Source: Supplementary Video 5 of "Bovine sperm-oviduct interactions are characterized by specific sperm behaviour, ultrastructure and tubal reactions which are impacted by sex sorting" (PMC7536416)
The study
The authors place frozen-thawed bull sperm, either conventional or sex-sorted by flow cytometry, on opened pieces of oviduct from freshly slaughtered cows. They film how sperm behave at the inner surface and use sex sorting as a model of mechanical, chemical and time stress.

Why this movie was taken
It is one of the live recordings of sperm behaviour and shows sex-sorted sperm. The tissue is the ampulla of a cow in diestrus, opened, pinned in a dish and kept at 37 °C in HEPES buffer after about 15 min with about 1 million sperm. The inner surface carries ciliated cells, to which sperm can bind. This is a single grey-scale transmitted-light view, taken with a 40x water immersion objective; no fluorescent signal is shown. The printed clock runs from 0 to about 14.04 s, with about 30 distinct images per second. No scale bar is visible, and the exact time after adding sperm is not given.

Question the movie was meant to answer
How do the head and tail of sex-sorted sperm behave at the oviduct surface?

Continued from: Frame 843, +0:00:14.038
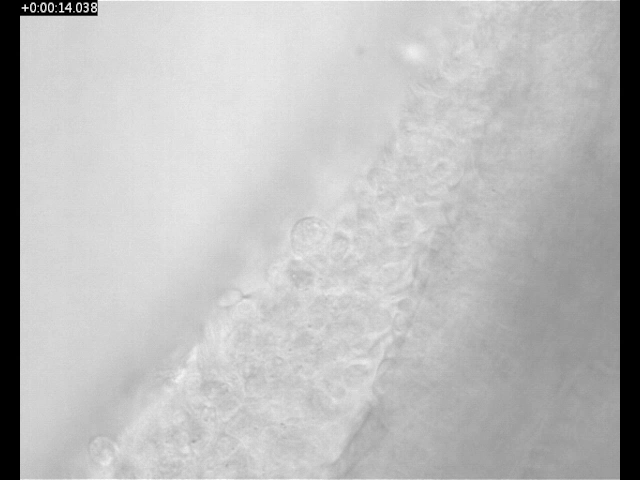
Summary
The oviduct's ciliated cells can hold sperm by the head, while dynein bends the flagellum using ATP. Here one sex-sorted bull sperm stayed at the ciliary fringe of an ampullary fold throughout 14.04 s and moved on two time scales. Its tail beat with similar positions returning about every 0.1 s, roughly 10 beats per second, or faster if beats fell between the 30 images per second. Each beat rocked the neck by about 60° or more when the head was face-on (2.8–3.2, 4.7–5.1 and 7.3–7.7 s) and made it nod in depth when the head was edge-on or oblique (2.4, 9.4–9.6 and 10.2–10.6 s).

More slowly, the whole cell turned around its head. From about 4 to 9 s it leaned along the fold, passed end-on, swung out into the lumen edge-on (4.53, 6.33 and 8.9 s), rolled face-on and leaned back, one round taking about 2 to 2.6 s. It turned almost end for end at 1.8–2.3, 10.6–10.7, 11.3–12.3 and 13.4–14.0 s. By 4.66 and 6.57 s its broad front end was seen at the fringe. That end wandered over about one head length but returned, so compliant cilia probably act as a swivel. Tail torque is the likely driver, with ciliary pushing a possible contributor. No release was seen.

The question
The movie partly answers the question. This sperm's head stays at the ciliary tips, probably attached by its front, and rotates around that contact while rolling between edge-on and face-on (2.60, 4.66, 6.57, 9.03 and 14.04 s). Its tail stays free and beats throughout, sweeping into the lumen or along the fold (0.53, 3.06, 4.80, 7.00, 9.27 and 12.53 s). Sorting and freezing have therefore not abolished head holding or tail movement in this cell. Fading at 3.00 and 7.83 s was followed by reappearance at the same site. In another movie of the study, a bound sperm labelled as tangential kept nearly one direction for about 15 s while its tail beat, so turning like this is not inevitable. The bond, acrosome state, true beat frequency and three-dimensional waveform are unresolved, and one sperm without a matched conventional control cannot show whether sorting causes the rotation.

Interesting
The sperm circles its attachment instead of rocking on a hinge: it swings out edge-on and comes back face-on, about every 2 to 3 s. This could mean a small contact on flexible cilia that lets torque dissipate. I am fairly sure of the turning, less of the cause. Ciliated patches along the same border flicker periodically, so cilia are probably beating and could push. In the study's movie titled for immotile sorted sperm, one head also rolls between edge and face about every 0.7 s, but which sperm is immotile is not marked. Labelled cilia, fast three-dimensional imaging and sperm with blocked dynein could separate tail torque, ciliary pushing and rebinding.

The flagellum hooks repeatedly to one side and is nearly straight between hooks (3.06, 3.17, 4.80, 5.00 and 6.63 s). After 9 s the hook appears reversed (9.27 and 12.53 s), as expected if the opposite face of the head is then in view. So the beat is probably lopsided, which could also drive the turning. Whether it is hyperactivation is uncertain; this can be induced by freezing as well as by capacitation (PMC11340796), and bull sperm show milder asymmetry without it (PMC7353979). Calcium imaging with high-speed recording, comparing sorted and conventional sperm, would test it.

A granular cell moves abruptly and becomes angular where the tail reaches it (2.60 s), then separates by 2.73 s. The tail may strike or briefly stick to loose cells, which could add load to the tether. Confidence is moderate for contact and low for adhesion, since overlap in depth is possible. Washed tissue with added red cells or inert beads, imaged in three dimensions, could distinguish them.

